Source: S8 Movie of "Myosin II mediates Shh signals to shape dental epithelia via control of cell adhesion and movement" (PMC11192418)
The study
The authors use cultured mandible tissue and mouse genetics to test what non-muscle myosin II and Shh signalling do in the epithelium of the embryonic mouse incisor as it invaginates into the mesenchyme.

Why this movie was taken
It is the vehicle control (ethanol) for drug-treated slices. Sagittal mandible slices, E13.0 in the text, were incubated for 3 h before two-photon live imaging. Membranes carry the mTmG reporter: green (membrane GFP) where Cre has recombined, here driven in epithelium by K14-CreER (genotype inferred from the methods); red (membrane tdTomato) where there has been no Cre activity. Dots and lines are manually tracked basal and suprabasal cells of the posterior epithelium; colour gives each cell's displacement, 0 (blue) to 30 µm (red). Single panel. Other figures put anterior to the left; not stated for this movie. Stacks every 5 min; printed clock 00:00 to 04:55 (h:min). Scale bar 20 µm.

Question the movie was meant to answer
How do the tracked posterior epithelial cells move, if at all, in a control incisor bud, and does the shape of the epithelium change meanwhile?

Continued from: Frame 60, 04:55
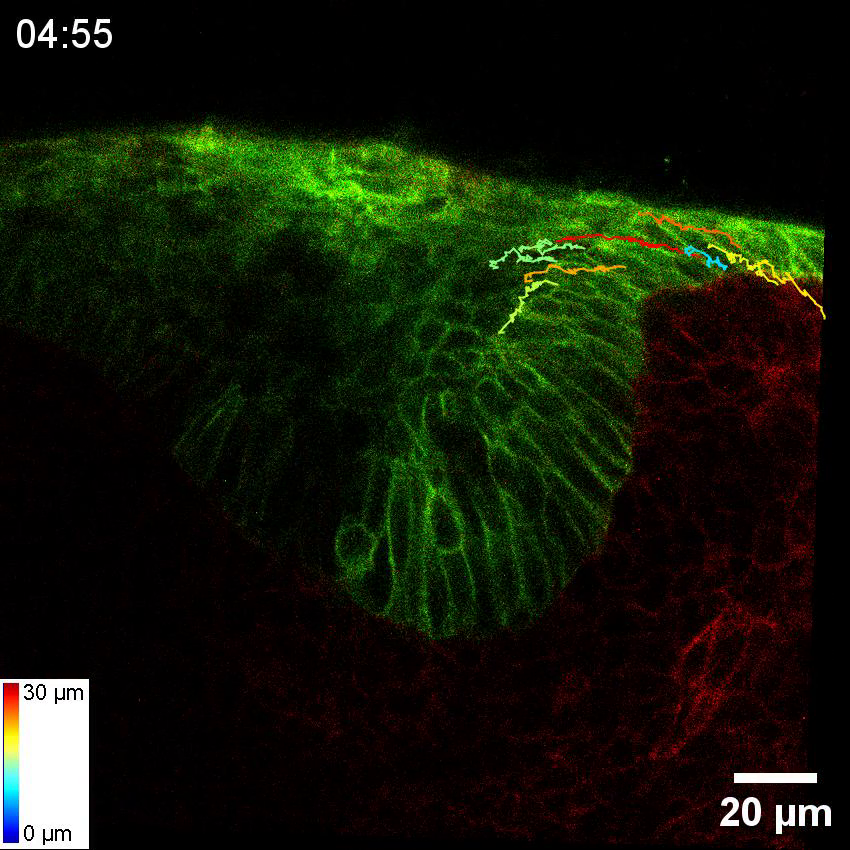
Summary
The control incisor bud remodels mainly on its posterior side. Tall basal cells fan around a core of rounder suprabasal cells, and sharp GFP/tdTomato boundaries mark the border with mesenchyme. From 00:20, tracked posterior cells move toward the bud centre, pausing and resuming at different times. Relative movement at the front from 01:15 to 03:15 suggests neighbour exchange. The group surges by 03:55, and the lowest front cell turns downward, lying about 12 µm deeper when its track ends after 04:50.

Shape changes little at first. From about 02:00 the posterior shoulder thins, and between 02:35 and 04:55 the tip deepens about 9 to 10 µm while the posterior flank becomes nearly vertical. The upper flank moves inward but the lower flank bulges outward, so the wedge becomes a rounder bud. Actomyosin-dependent rearrangement is a plausible driver, but myosin and force are not visible. Proliferation may contribute: basal cells round up, and one sequence resembles a daughter re-entering the basal layer, although no division was seen directly.

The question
The posterior cells do move. The eight original tracks show net displacements of roughly 15 to 35 µm toward the bud centre, unevenly and over different durations; the shorter, late-started track covers about 9 µm. The epithelium also changes shape: the tip lies about 11 to 12 µm deeper and the posterior flank steepens, best seen by comparing 00:00, 02:35, 03:55 and 04:55.

The movie answers movement clearly and shape change partly, because changing cell profiles indicate focal shifts, and early vertical shifts of about 3 µm are shared by neighbouring mesenchyme. The black image margin, which moves in by up to about 8 µm at late times, suggests registration, so displacements depend on the reference chosen. One control cannot establish that flow causes invagination or that it needs myosin or Shh.

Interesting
1. The posterior shoulder thins from about 48 to 18 µm as mesenchyme comes to lie beneath it (00:00 to 04:55). Cells may leave the shoulder to supply the bud, or mesenchyme may push upward. The change is clear in this plane, but its cause is uncertain. Tracking both tissues in 3D and ablating mesenchyme locally would help.

2. Upper posterior basal cells tilt from about 55° to 26° above the horizontal, converging on the core as the lower bud broadens; cells lower on the flank reorient less. This could reflect apical convergence and the start of a neck. In molar placodes, inward-leaning shoulder cells couple a contractile, intercalating suprabasal layer to the basal lamina, and that layer narrows into the neck (PMC4784948). I am moderately confident of the reorientation, less so of its cause here. Apical area measurements, live myosin imaging and laser cuts could test it.

3. Rounded cells appear within the basal layer near the tip (01:05, 04:30) and high on the posterior flank (01:00, 02:00). After the first is lost, a smaller round cell appears in its place at 02:15, turns oval and seems to taper toward the interface by 02:45, much like a re-inserting daughter in another movie of this study. Such divisions could add cells locally, away from the apical surface. My confidence is low to moderate, since the optical plane wandered and no division was seen. A live histone reporter or phospho-histone H3 staining would test this.

